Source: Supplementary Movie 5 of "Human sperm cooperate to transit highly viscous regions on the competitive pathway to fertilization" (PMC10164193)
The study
The authors bring human semen, a low-viscosity fluid, into contact with a more viscous medium in a microfluidic channel, mimicking viscosity differences in the female reproductive tract. They film how sperm swim in the viscous medium, both individually and in relation to neighbouring sperm.

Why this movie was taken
Most of the study uses polyvinylpyrrolidone (PVP) as the thickener. This movie belongs to a control set (Movies 5 to 7) using a different thickener, 1% methylcellulose, nominal viscosity 100 cP, to separate effects of viscosity from effects of PVP chemistry. Unlike PVP, methylcellulose is shear-thinning. The movie is a single grayscale transmitted-light view, with no fluorescent label described; the assay used an EVOS microscope at 20x. Whether the sperm came from a frozen donor sample or a fresh patient sample is not stated. No clock or scale bar is visible in the frames supplied, and the frame interval and playback speed are not given. Some frames are repeats.

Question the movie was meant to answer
How do human sperm swim in the methylcellulose medium, and how do their heads and flagella move relative to neighbouring sperm?

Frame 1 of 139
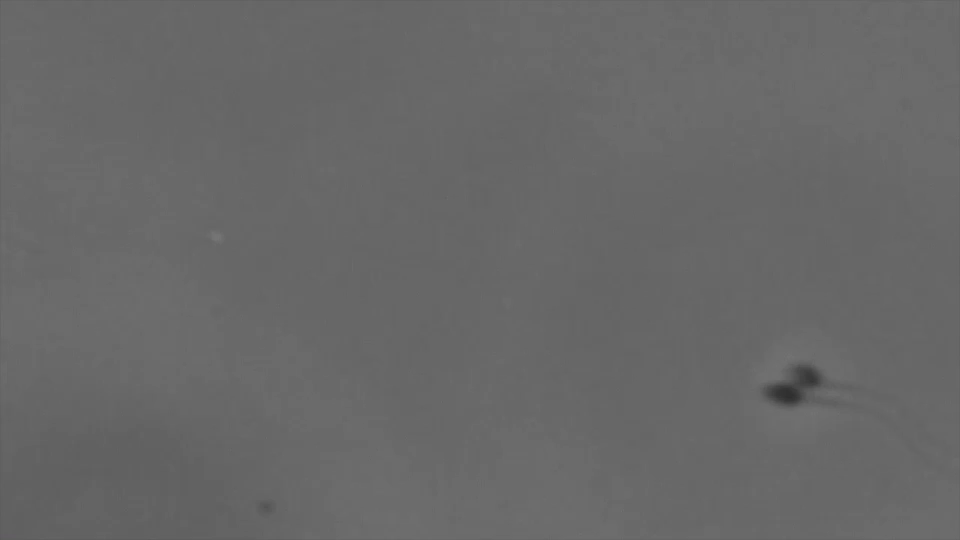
Each human sperm is a self-propelled cell: a compact head carrying the condensed paternal genome and acrosome, a midpiece packed with mitochondria, and a long flagellum built around a 9+2 axoneme. ATP-driven dynein arms slide the doublet microtubules against one another, and the cell turns that sliding into bending waves that normally travel from the head toward the tail tip. At this scale inertia is negligible, so the sperm advances only while its flagellum works against viscous drag. In other work, thicker media flatten the beat, confine bending toward the distal flagellum and reduce head yaw. Methylcellulose also shear-thins, so a beating flagellum may feel less resistance than the nominal 100 cP. The experiment asks whether sperm swimming and coordination with neighbours depend on viscosity itself rather than on PVP chemistry.

Here two sperm already lie side by side, their heads touching or overlapping in projection, one slightly ahead, and both pointing into cell-free medium. Their flagella trail close together and curve the same way, with the proximal part nearly straight, as expected under high viscous load. This suggests a pair swimming together, but one frame cannot show whether they are moving, beating in phase, adhering, or have met by chance.

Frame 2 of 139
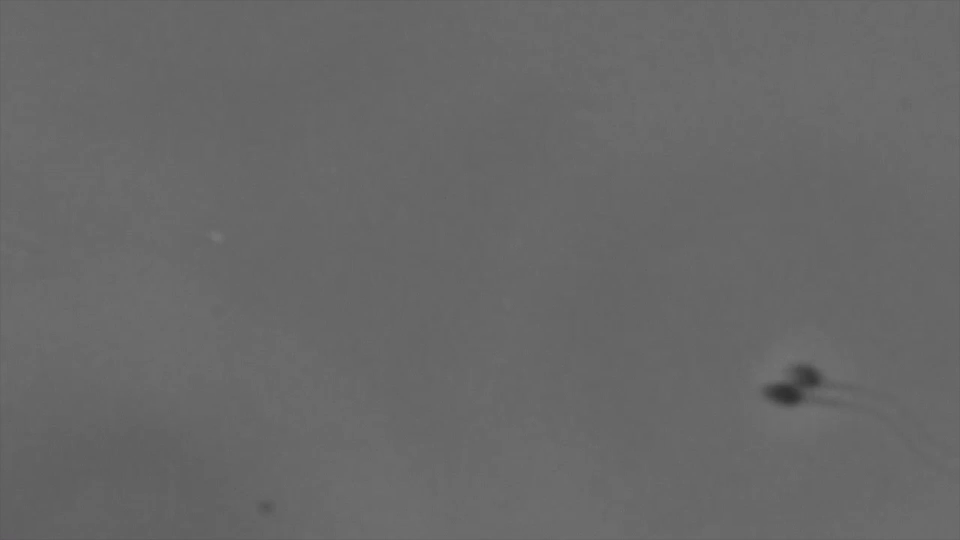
The two sperm show no resolvable change over this single-frame step: both heads keep the same staggered contact, and the flagella hold the same shared curve. This does not show that the cells are immotile. Some frames in this movie are repeats, and the frame interval is unknown, so this pair may be one exposure shown twice, or two samples taken too close together for a slow beat in methylcellulose to displace the cells.

The interval therefore cannot tell a live pair between visible displacements from a stalled or adherent one. The useful test comes later: if dynein-driven bends are travelling along these flagella, the curves should change shape, and the heads should advance relative to the stationary specks in the medium. Whether both cells then bend and advance together will show if the pairing is more than a chance contact.

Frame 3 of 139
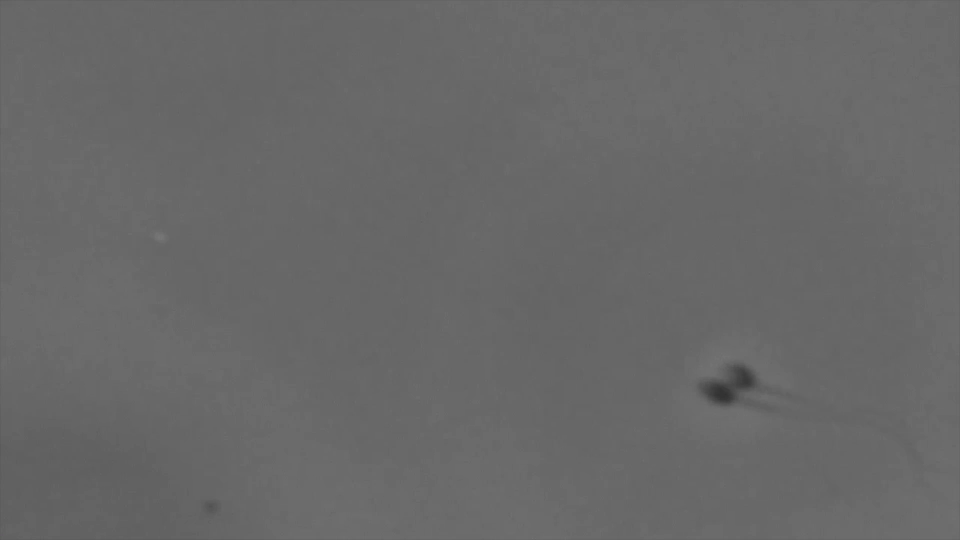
Both sperm are alive and beating: dynein-driven sliding has carried a bend down their flagella. The main curve, which lay about two head lengths behind the heads, is now roughly four behind, leaving a longer, straighter proximal stretch. The two proximal flagella tilt together, and both heads turn by a similar small angle in the same direction, as expected when each head counter-rotates against its flagellum's torque. This suggests the beats are close to in phase, although the distal flagella converge and fade, so their phase there is unclear.

Little of the apparent forward jump is swimming. The specks shift almost as far in the same direction, so stage movement or flow carries most of it, and the earlier note was wrong to treat them as stationary. Relative to them, the heads gain perhaps a fifth of a head length while keeping their staggered contact. Hydrodynamic coupling or head adhesion could both hold this pair together.

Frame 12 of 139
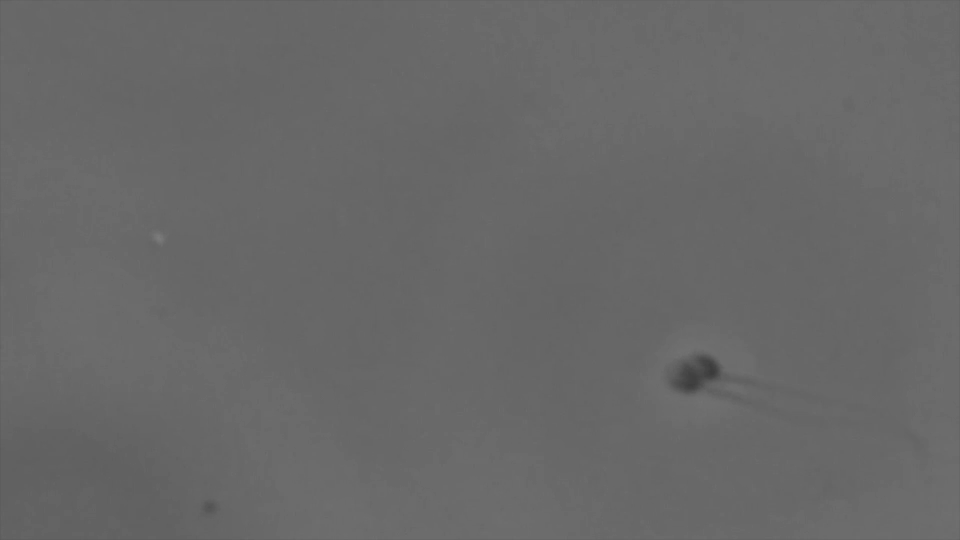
The two sperm are now clearly swimming as a pair. The specks in the medium stay almost still while both heads advance about 0.8 head length, so the drift that dominated the last interval no longer explains the motion. Each distal flagellum swings one way and back while the proximal part stays fairly straight, tilting only slightly. This fits dynein-driven bends growing toward the tail under high viscous load. The proximal flagella tilt together and run nearly parallel, supporting a near in-phase beat, although the faint tips leave distal phase uncertain.

The leading head changes from a narrow, dark profile to a broader, paler one. Human sperm heads are flattened, so this is probably a partial roll toward face-on, though a focus change could contribute. The heads also overlap more, with the leader still ahead. The flagella remain separate for much of their visible length, so they are not bound along that stretch, but head adhesion and hydrodynamic coupling both remain possible.

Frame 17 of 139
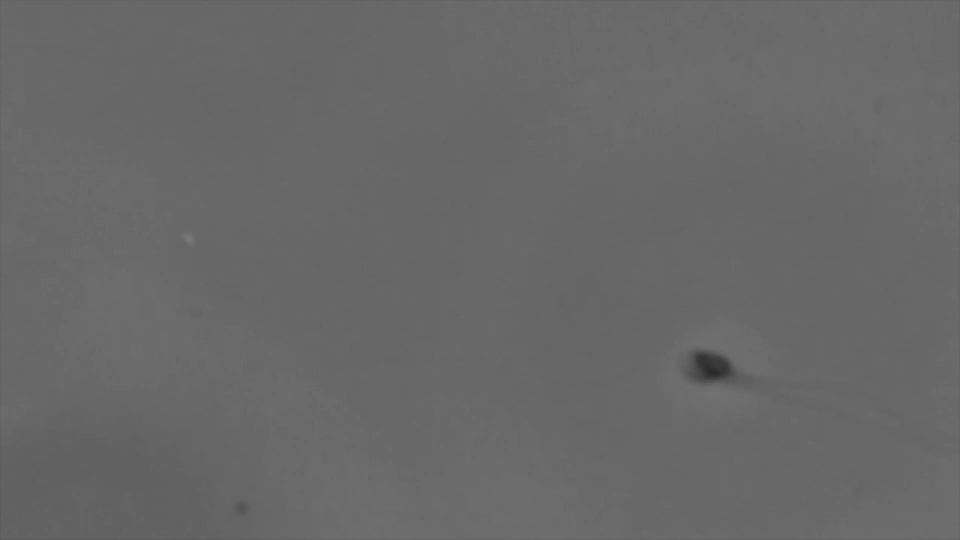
The pair keeps swimming forward and then rolls, probably as a unit. The specks jump together by about three-quarters of a head length backward relative to the swimming direction, which fits a stage shift, while the heads are carried back only about half as far, so the sperm gain a little under half a head length on the medium.

The lower cell keeps the lead, and the heads barely change their staggered, two-lobed arrangement until the end, when they quickly collapse into one compact, darker profile with a paler front edge. The flagella, previously separate from the neck, now emerge almost superimposed. Overlap of both heads and necks fits rotation about a shared long axis, placing one cell over the other; a focus change could add to the darkening. Rolling normally arises from a three-dimensional component of the flagellar beat. The heads' continued contact favours close coupling, but cannot separate adhesion from hydrodynamics.

Farther back, one flagellum arches away from its straighter neighbour before they reconverge, so their beats may not be identical, though the roll changes this projection too.

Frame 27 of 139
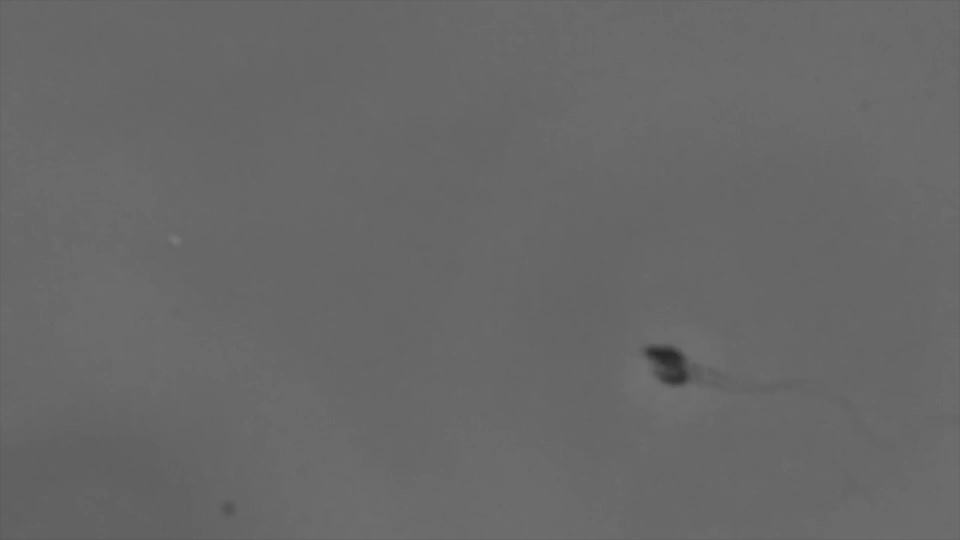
The pair has carried its roll through the stacked position, and the two heads reappear side by side, so the compact profile was two overlapping cells rather than the loss of one. For most of the interval they project as a single broad oval. They then separate quickly into a narrow, very dark upper head and a paler, fuller lower one, still touching. The upper cell is now ahead, whereas the lower one led before the stack. A half turn that exchanged the cells' sides would do this with the same sperm still leading, though the heads could instead have slid past each other while hidden.

The stacked oval is about as broad as one face-on head, so the flattened heads probably lie face to face there, and the leader then turns edge-on as the pair opens. Focus also changes.

The cells gain about 0.7 head length on the specks, the rest of their shift being drift. Their flagella carry changing bends, strongest distally, and run almost superimposed by the end of the stack before parting slightly behind the necks and reconverging. This supports closely matched beats, probably through hydrodynamic coupling, but adhesion at the heads could equally keep them together.

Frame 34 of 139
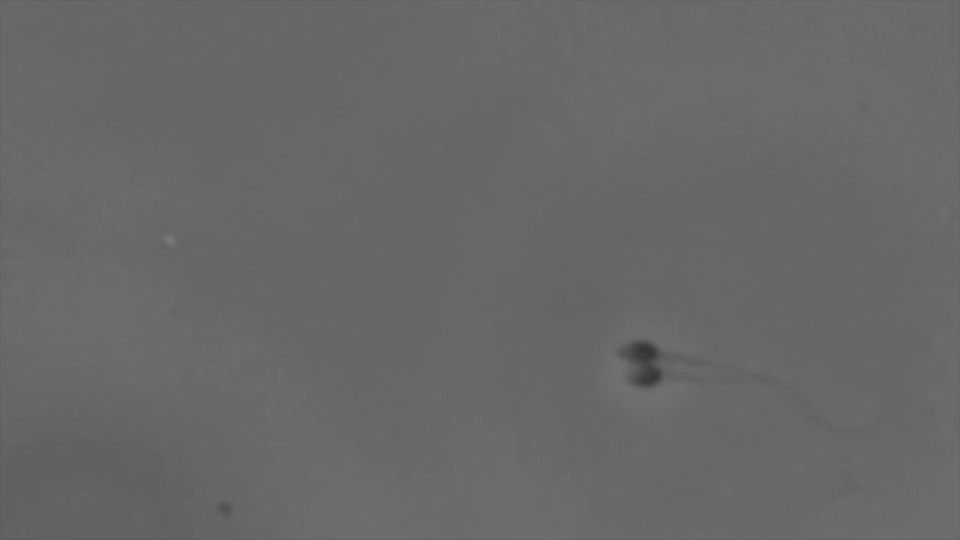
The pair keeps swimming while the upper, leading head turns from a narrow, dark profile to a broader, paler one, probably rolling toward face-on; its neighbour was already paler and rounds out earlier. They stay side by side and touching, with less stagger. Two fairly broad heads abreast do not fit a face-to-face pair turning as one rigid unit; each head probably rolls partly on its own axis, or the contact slides. That argues against rigid adhesion, but not against a flexible bond.

The proximal flagella are now clearly separate, running almost parallel before merging in projection a few head lengths back. They swing together between two similar configurations about twice, and both heads yaw slightly with them. This is the best evidence so far for a shared, near in-phase beat, probably sustained by hydrodynamic coupling between the close flagella, though each distinct view nearly inverts the one before, so the sampling is close to half a beat and could hide the true beat rate. The heads gain about half a head length on the specks, which barely drift, so this advance is mostly propulsion.

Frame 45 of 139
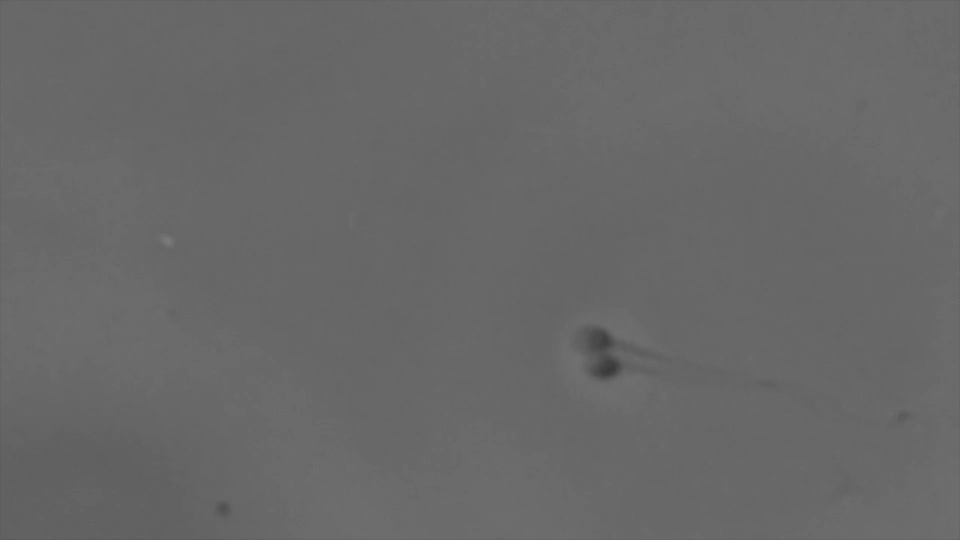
The pair is now propelling itself by bends that can be followed tailward. A bend forming a few head lengths behind the heads moves toward the tail tip while a new one follows, as expected from dynein sliding that switches sides along the axoneme. Each distinct view shifts the wave by roughly one to two head lengths, approaching half a wavelength, so tailward travel is the best match but its speed is not measured. The proximal flagella stay nearly straight and tilt together, and beyond their meeting point the two trace almost one shared line through each bend. That strengthens the case for in-phase beating, although one distal flagellum could be hidden or out of focus. The heads gain nearly one head length on nearly still specks, so this is swimming.

At the end, the distal wave flattens in projection, leaving a faint line with isolated dark points. The beat probably continues out of the focal plane, with the points marking steeply inclined segments, rather than stopping. This fits continuing roll: the upper head broadens and pales more than its neighbour, and their stagger increases slightly. Unequal changes again favour compliant contact, with hydrodynamic coupling or flexible adhesion both possible.

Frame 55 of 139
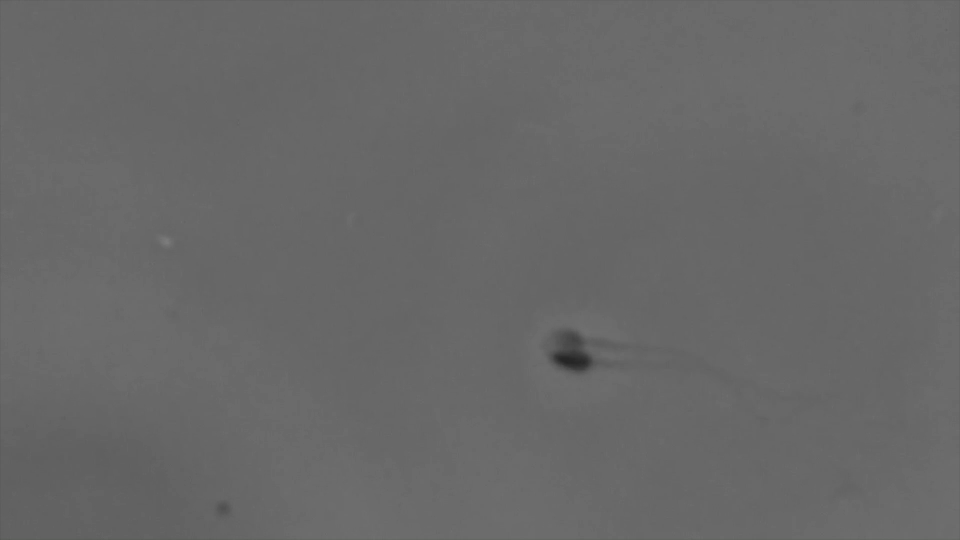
The two sperm keep swimming together but roll unequally. The lower head quickly changes from a fairly broad profile to a narrow, very dark one, probably turning edge-on, while its neighbour stays broad and pale. The heads remain in contact and their centres draw closer as the lower one narrows. A rigid bond between them is now hard to support; sliding contact or a flexible adhesion still fits.

Both flagella soon show distal bends again, and the isolated dark points have vanished, supporting a beat that continued out of focus rather than stopping. As the lower head narrows, one flagellum bows away from the other before they reconverge, so the earlier single line was partly overlap in projection. By the end, the proximal flagella run nearly parallel and both turn the same way about three head lengths back, which fits closely matched but not identical beats, probably coupled through the fluid. The heads gain roughly two-thirds of a head length on almost still specks, so this is propulsion.

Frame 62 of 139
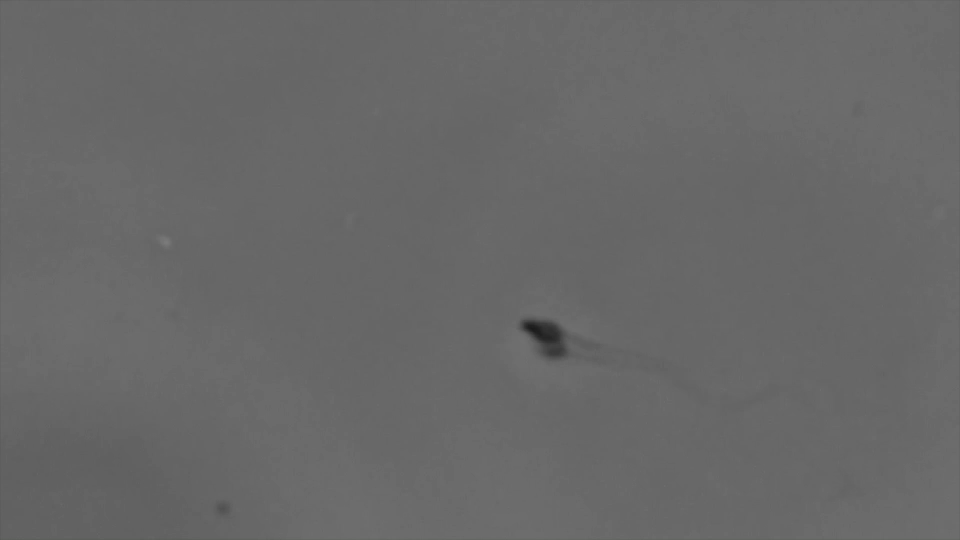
The edge-on turn passes from one sperm to the other, so the two cells are probably rolling in a similar way but out of step. The lower, trailing head loses its narrow, very dark profile first. The upper, leading head then darkens and ends as a sharply tapered wedge, while its neighbour looks smaller and paler, partly overlapped. The upper cell also turned later in an earlier roll, so it may consistently lag, though focus may contribute. The heads stay in contact as the upper tip moves further ahead, again favouring sliding or flexible attachment.

The flagella match only intermittently. They run parallel, then one bows away before rejoining the other, and they next converge closer to the heads. By the end, they separate proximally and appear to merge into one deep distal bend. Differing roll angles could produce some of this mismatch, but the repeated return to a shared curve fits loose hydrodynamic coupling. The pair swims roughly three-quarters of a head length past stationary specks, so the mismatch does not stop propulsion.

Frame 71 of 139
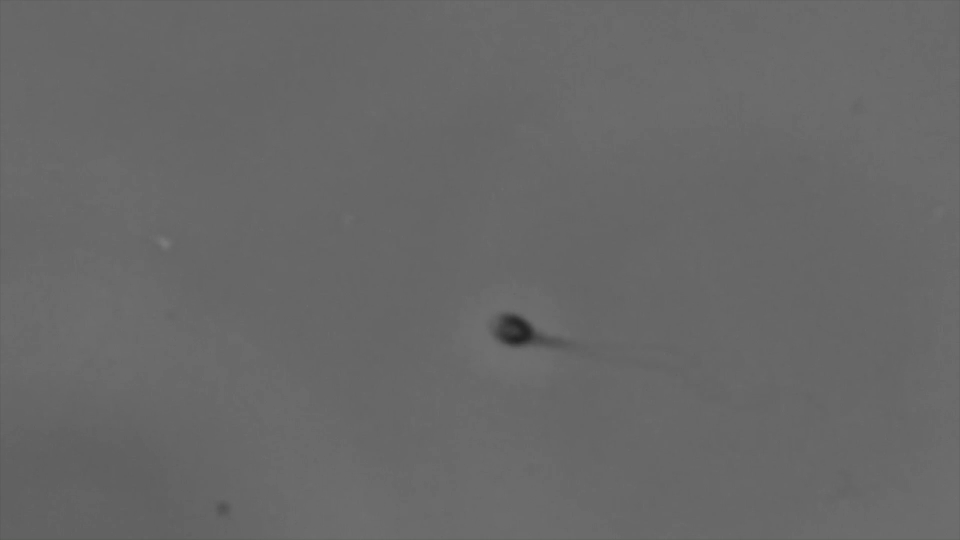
The two sperm have rolled back into a stack, one cell over the other. Their staggered heads quickly merge into one compact oval, which then persists while two flagella can still be distinguished behind it, so neither cell has left. This second stacking fits the pair revolving about a shared axis, probably driven by three-dimensional flagellar beating, though rocking back and forth could look the same. The broad outline suggests that the flattened heads again lie face to face, so their earlier unequal rolls did not permanently misalign them. The dark rim and pale centre probably reflect overlap and defocus rather than a change in the acrosome.

The flagella are still separate at the necks when the heads first merge, then nearly superimpose there. Farther back the mismatch persists: in some views they bow apart and rejoin, and in the views between they follow nearly one curve. By the end they share a thick proximal line and part about two head lengths back. Beats that are close but not identical would do this, as would two similar waves seen at different roll angles. The pair gains about two-thirds of a head length on still specks, so propulsion continues through the roll. Hydrodynamic coupling and flexible adhesion both remain possible.

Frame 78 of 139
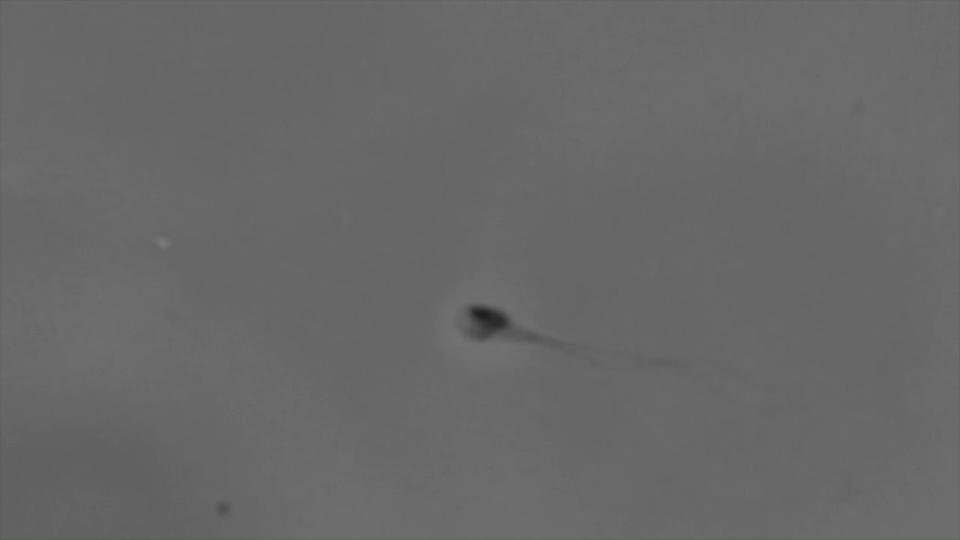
The two sperm roll out of their second stack unequally. The single compact profile persists for most of the interval, loses its pale centre, then quickly opens into a narrow, very dark upper head and a broader, paler lower one, still overlapping. The upper head is probably near edge-on and its neighbour closer to face-on, though depth differences could add to the contrast. When the first stack opened, the leader was the dark, narrow cell; now the dark one sits slightly behind, so the cells do not keep a fixed relative orientation, again favouring sliding or flexible contact.

A dark upper head over a paler neighbour recalls the arrangement before stacking, but then the dark head led, and now the front of the paler, lower head lies ahead. This suggests a half turn that exchanged the cells, with the trailing cell again edge-on first. The stack hides their identities, so sliding cannot be excluded.

The proximal flagella first align into one nearly straight line, then part one to two head lengths behind the heads and soon reconverge, consistent with close but imperfect coupling. The pair gains about 0.7 head length on still specks, so it keeps propelling itself through the roll.

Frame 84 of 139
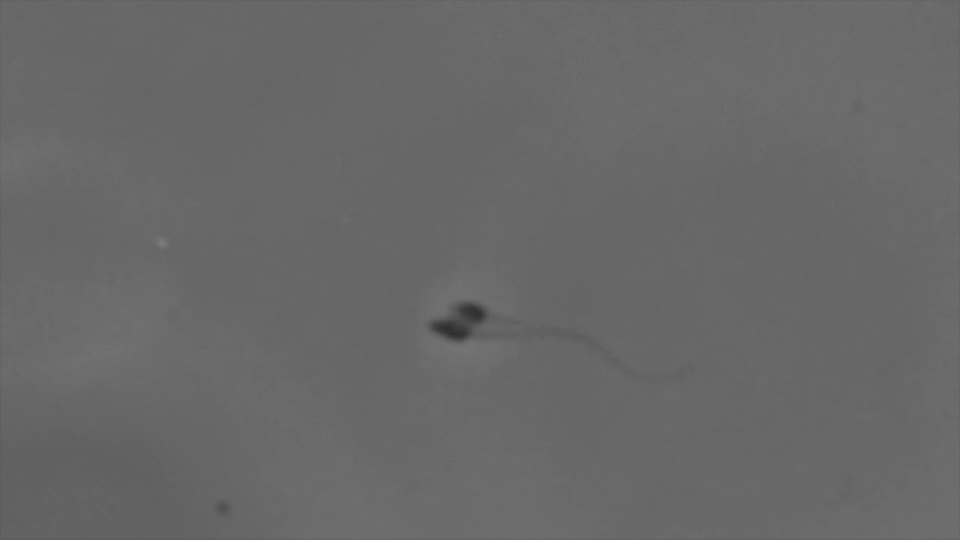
The two sperm roll apart from their stack one after the other: the upper cell begins narrow and very dark, then fades and shortens in projection as its neighbour turns from broad and pale to narrow, dark and tapered. The edge-on orientation has probably passed from one cell to the other, as before, but in the opposite positional order. The lower tip now clearly leads, whereas the upper one led before stacking. The leader also changed sides through the first stack, in the other direction. These reversals fit half turns that exchange the cells, with the same sperm leading and rolling later, and make a simple return to the earlier arrangement less likely, though sliding heads could reverse the lead too.

The necks separate, but the flagella meet about two head lengths back and appear to share a deep distal wave. The curve inverts from one distinct view to the next, which fits a half-beat advance of a tailward wave but cannot by itself show the direction of travel. The regular reversal is consistent with closely matched, dynein-driven beating that has rolled back into the focal plane. The heads gain over half a head length on still specks while staying in contact.

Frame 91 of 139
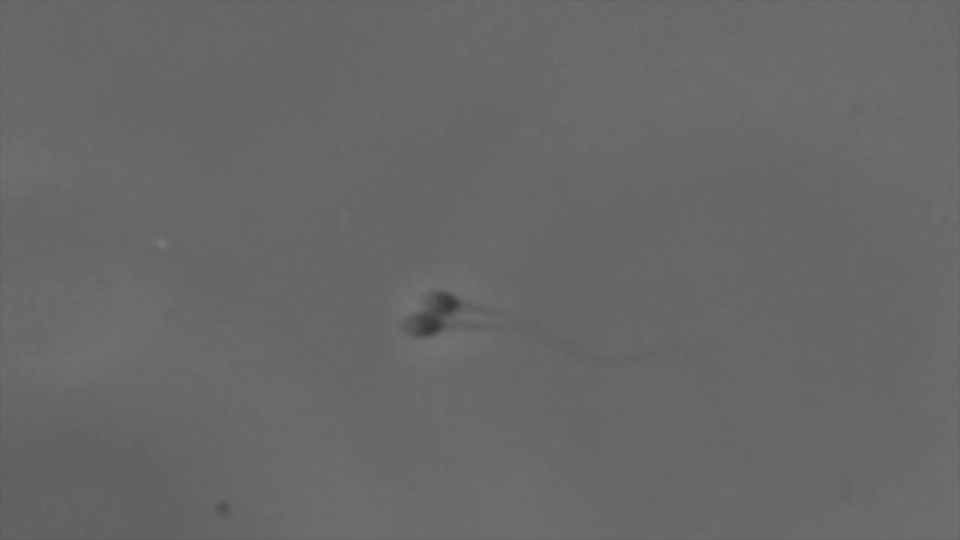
The two sperm finish turning out of their edge-on phase and now lie nearly face-on, side by side. The leading lower head first becomes very dark and narrow, then broadens and pales; its neighbour, already less narrow, also becomes a rounder oval. The paler front and darker rear of each head probably reveal the acrosomal region and the area behind it in flat view, not acrosomal loss. The head centres move slightly apart across the swimming direction while the stagger barely changes, as expected if touching flat cells broaden edge to edge. The same cell keeps the lead, which still favours a half turn with exchanged sides, although this order of profiles would also fit rocking back.

The proximal flagella stay nearly straight and tilt together through about two alternations, with the heads yawing slightly. They meet farther back and share alternating distal bends, strengthening the case for a near in-phase beat. The pair swims about two-thirds of a head length past still specks, but adhesion cannot be excluded.

